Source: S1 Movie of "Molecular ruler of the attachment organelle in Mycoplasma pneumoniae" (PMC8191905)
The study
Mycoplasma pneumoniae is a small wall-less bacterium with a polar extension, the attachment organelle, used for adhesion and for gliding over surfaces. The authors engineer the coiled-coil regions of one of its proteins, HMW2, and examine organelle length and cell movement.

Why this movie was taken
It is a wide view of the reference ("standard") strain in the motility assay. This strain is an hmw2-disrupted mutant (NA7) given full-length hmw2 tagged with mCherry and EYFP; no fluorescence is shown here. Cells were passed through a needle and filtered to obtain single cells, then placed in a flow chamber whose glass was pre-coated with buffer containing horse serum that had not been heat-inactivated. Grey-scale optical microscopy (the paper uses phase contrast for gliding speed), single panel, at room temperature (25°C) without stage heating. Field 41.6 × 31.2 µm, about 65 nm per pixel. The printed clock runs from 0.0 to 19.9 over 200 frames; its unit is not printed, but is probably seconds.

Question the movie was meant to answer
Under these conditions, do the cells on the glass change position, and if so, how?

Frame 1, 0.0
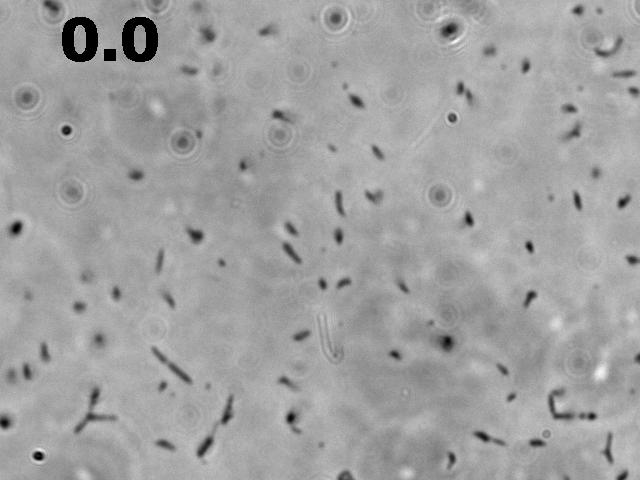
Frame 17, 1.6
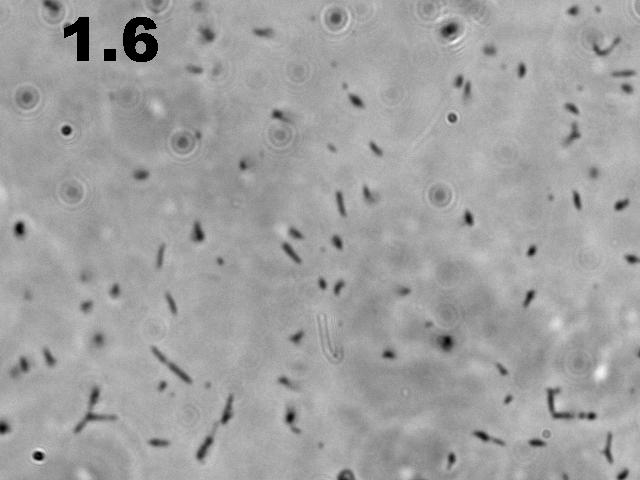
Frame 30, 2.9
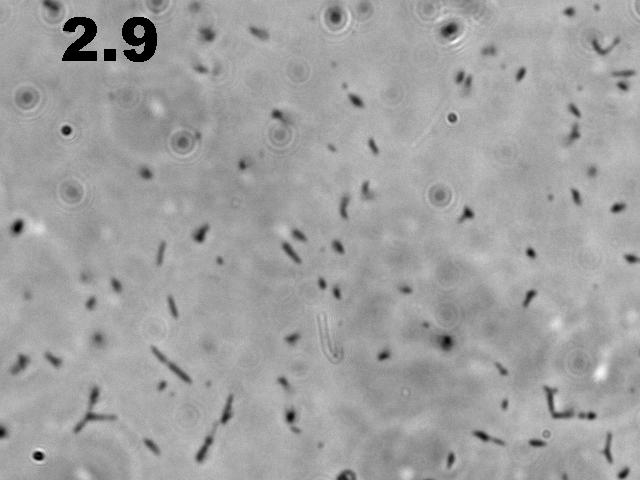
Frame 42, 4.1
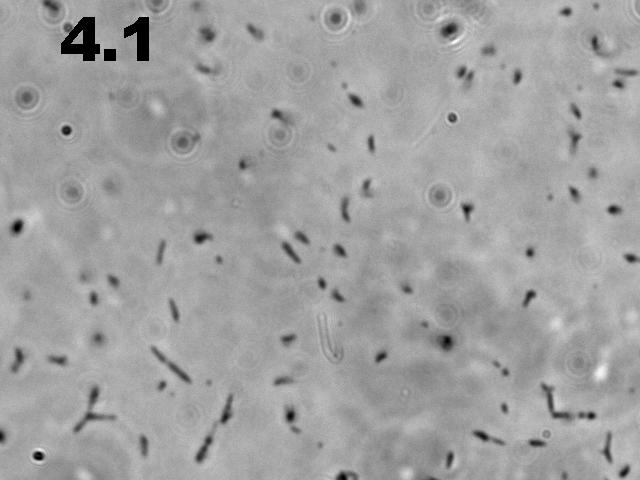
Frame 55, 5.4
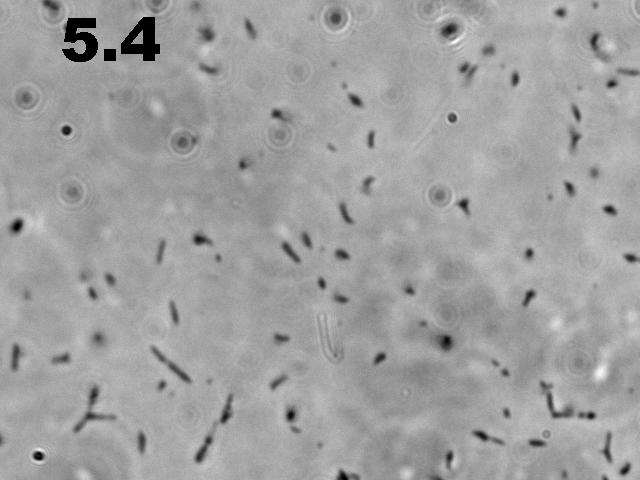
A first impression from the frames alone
The pivoting cell dwells at the same two angles on successive laps. The narrow end starts up-left and turns the same way from the first frame, so the total by the end is about 1.6 turns, more than the 1.25 counted from 4.1. Its speed is uneven and the slow phases seem to recur. It stays near straight up at about 1.1-2.5 and again at about 12.5-14.9, and near level to the right at about 3.9-5.6 and again at about 17-18.4. It crosses the lower and left-hand directions without a comparable stop. One lap takes roughly 11-13 clock units. Repeated dwells suggest something fixed in space, such as uneven binding sites on the glass or a second tether that strains at those angles, instead of random stalling of the motor. On the second lap the tip also meets the small dot on its right. Only two visits per angle exist, so chance is possible.

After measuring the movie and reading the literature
One pivoting bacterium slows twice at similar angles
One bacterium turned in place for 1.6 turns, and its two strongest slow-downs on the second lap fell within a few degrees of slow-downs on the first, but this is one cell, one of the two happened while it touched a neighbour, and whether anything fixed on the glass causes it is untested.

The decisive tests, many laps and several pivoting cells, cannot be run: this is one cell in one movie with 1.6 turns, and S2 has no pivoting cell.

What is seen. Most cells glide along curved paths, but one large wedge-shaped cell stays in place. Its angle, measured in all 200 frames, turns clockwise through 572°, with a lap of 11.6-13.4 clock units. The reader's total, lap time and uneven speed are right.

Two of three second-lap slow phases, the two deepest, have a first-lap partner: 80° with 81° (near upright) and 344° with 345° (near level, right). The strengths differ: upright is a slowing in lap 1 (17°/s) and almost a halt in lap 2. The claim that the lower and left directions lack a comparable stop is wrong: the cell holds at 212° for frames 91-98. Those directions were crossed once, so only 210° of the circle tests recurrence.

Does the match beat chance? Results are mixed. When speeds are shuffled in blocks, both deep stalls matching to 1.1° is rare (p about 0.001 or less), and within 7° p is 0.014-0.017. Before neighbour contact, which leaves essentially the upright site, p is 0.036-0.078. Against this, the whole record gives p=0.09-0.22, a 230-240° lag correlates better than one lap, and every test was chosen after the pattern was noticed. The second-lap stall at right also falls within contact with a small neighbour, leaving one clean match. Recurrence is suggestive, not established.

The cause is untested. Uneven speed itself is ordinary: CV 0.32-0.36 against a median of 0.38 over 42 tracks. I favour a pinned cell driven round irregularly, with coincidence and contact explaining the match (about 0.50), over a spatially fixed obstacle or tether (about 0.40).

Which part drives is also unknown. The narrow tip sweeps at about 0.5 µm/s, over twice this strain's 182 nm/s, and in 20 of 20 glider tracks the front half is darker. The faint arm may therefore be a swept tail, with propulsion nearer the pivot; but the paper draws the organelle as a narrow extension and it is not labelled here.

The source paper, whose five main figures were all viewed, does not report or plot this; its speeds come from straight gliders. The nearest known work is in-place rotation with pauses in M. mobile ghosts. What remains new is an intact M. pneumoniae cell doing so and a hint, in this one cell, of repeated slow angles.

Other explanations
1. Something fixed in space (uneven binding sites or an off-centre second tether): about 0.40. For: both deepest lap-2 stalls matched, a check. Against: whole-record p=0.09-0.22, a larger 230-240° lag, unequal strength (17 vs 0°/s), second site confounded. Binding sites and tether cannot be separated.
2. Dot contact causes the lap-2 stall at right: about 0.5 for that stall alone (compatible with any overall account). For: the stall lies inside contact and motion resumes on separation. Against: contact began before the slowest phase, and lap 1 slowed at this angle without the dot.
3. Measurement artefact: below 0.05. Four rings agree, drift about 1 px, no repeated frames.
4. Regular intrinsic angular stepping: about 0.05. For: 230-240° lag peak. Against: irregular spacing, found post hoc.

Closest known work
PMC6068192 (opened at keyword passages), nearest: M. mobile permeabilised ghosts rotate at a fixed position, mostly about one end, with pauses and 33-34° steps, attributed to non-specific attachment as pivot plus legs as drive; its introduction cites pivoting of an elongated cell. Same: in-place rotation of a gliding mycoplasma with dwells. Differs: species, ghosts, about 2 turns/s, and no lap-fixed dwell angle in the passages read. Left as new: an intact M. pneumoniae cell doing it, with a suggestion of angle recurrence.
PMC8498583 (opened at passages): M. pneumoniae 14-19 nm steps, stall force 20-24 pN, binding drag; no rotation in passages seen.
PMC12056559 (opened at passages): simulated pinned filaments rotate or beat; different system.
PMC4923136 (opened at keywords): gliding review; no pivoting passage found.
Williams et al. 2018 on sialylated receptor setting: seen only as a reference, not retrieved, not read.

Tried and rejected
Axis and tip angles from segmentation merged with the dot at about frames 167-189; a ring profile inside the dot was used instead. A circular-roll null (p=0.003-0.42) was rejected because rolling preserves recurrence structure. Bend of the narrow arm: median +1.5°, sign varies, uninformative about which end drives. Free circlers as repeat control: too little overlap. A three-lobed cell at (460,215) and a branched cell at (575,135) change orientation but translate or are multi-part. My first verdict, that the match was mostly chance, relied on whole-record correlation; the stall-matching surrogate is less favourable to chance and I lowered it.

